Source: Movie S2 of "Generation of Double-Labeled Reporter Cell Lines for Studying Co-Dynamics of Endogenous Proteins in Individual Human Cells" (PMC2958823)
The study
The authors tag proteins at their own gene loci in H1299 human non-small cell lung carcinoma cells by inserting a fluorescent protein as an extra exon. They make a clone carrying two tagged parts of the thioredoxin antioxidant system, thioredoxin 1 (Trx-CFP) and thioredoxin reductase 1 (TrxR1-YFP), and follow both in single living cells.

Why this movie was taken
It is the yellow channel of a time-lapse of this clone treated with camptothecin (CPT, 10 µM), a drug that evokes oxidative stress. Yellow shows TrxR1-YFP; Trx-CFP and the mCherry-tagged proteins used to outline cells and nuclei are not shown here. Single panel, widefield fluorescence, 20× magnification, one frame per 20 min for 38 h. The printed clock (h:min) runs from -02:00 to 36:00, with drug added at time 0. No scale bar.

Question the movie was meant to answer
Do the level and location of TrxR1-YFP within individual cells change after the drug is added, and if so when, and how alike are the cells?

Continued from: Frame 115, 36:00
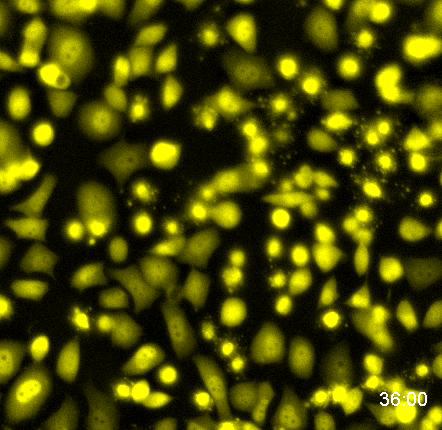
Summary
TrxR1 uses NADPH to keep thioredoxin reduced, so its location affects where that reducing power can be regenerated. Before camptothecin, TrxR1-YFP was mainly cytosolic with dimmer nuclei, and rounding or division brightened cells by thickening them. A contraction around 00:20 reversed by 01:00, so handling probably caused it. Divisions continued until about 04:20, and I found none afterwards, consistent with a checkpoint stopping cells hit during replication.

From about 07:00, nuclear and cytoplasmic signals evened out. The median nuclear-to-cytoplasmic ratio rose from about 1.0 before drug to 1.3 at 10:00, 1.7 at 15:00 and 1.8 at 19:00, then settled near 1.9–2.0, with dark, presumed nucleoli excluded. Between 07:00 and 19:00 the typical nucleus kept its signal while its cytoplasm lost about 40%. Transfer with nuclear retention and selective loss of cytoplasmic enzyme both fit. Spread survivors kept the pattern to the last measurable frames. One cell fragmented from 25:40, and from about 29:00 many cells shrank, blebbed and broke up in apoptosis-like death.

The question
Location clearly changes: suspected from 07:00–08:20, convincing by 10:20–12:20 and present in about nine cells in ten by 15:00. Thickness does not explain it, because Trx-CFP, recorded in the same cells, only moved from about 1.4 to 1.5. The direction is shared by nearly all cells; tracked cells reach half their change mostly between 10 and 15 hours.

Level shows no shared rise. Field-wide TrxR1-YFP falls by about 17% between 06:00 and 19:00, while Trx-CFP stays level, so flattening alone is not the cause; slow bleaching of YFP remains possible. Late bright cells are mostly compact. There is no untreated control over the same hours, so the drug is the likely cause, not a proven one; other work on this reporter system also reports TrxR nuclear entry after camptothecin and after an HSP90 inhibitor (PMC5341406).

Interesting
1. Nucleoli appear to remodel. Dark spots in TrxR1 number about 2.8 per nucleus until 08:20, 2.2 by 15:00 and 1.7 by 19:00. Trapped topoisomerase I could disturb ribosomal DNA transcription, so this may be nucleolar stress. Moderately sure of the change, less of its cause, since brighter nuclei alter contrast. Test: image fibrillarin and nascent rRNA alongside TrxR1.

2. Rounding is not always mitosis. One lower-right cell became a sphere by 06:40 but kept one compact nucleus in the mCherry recording, turned angular from about 16:00 and respread by 19:00. It probably contracted and recovered. Fairly confident that it was not mitotic, unsure why it contracted. Test: tagged histone with a myosin activity reporter.

3. Death is abrupt but delayed, and more common in central and right-hand groups than at lower left. Earlier work found no measurable dependence of camptothecin death on cell-cycle phase (PMC5341406), so lineage, local signals or protein levels may set fate. Confident of the asynchrony, unsure of the regional bias in one field. Test: track lineages with a caspase reporter, then block TrxR1 nuclear entry to ask whether relocation protects cells.

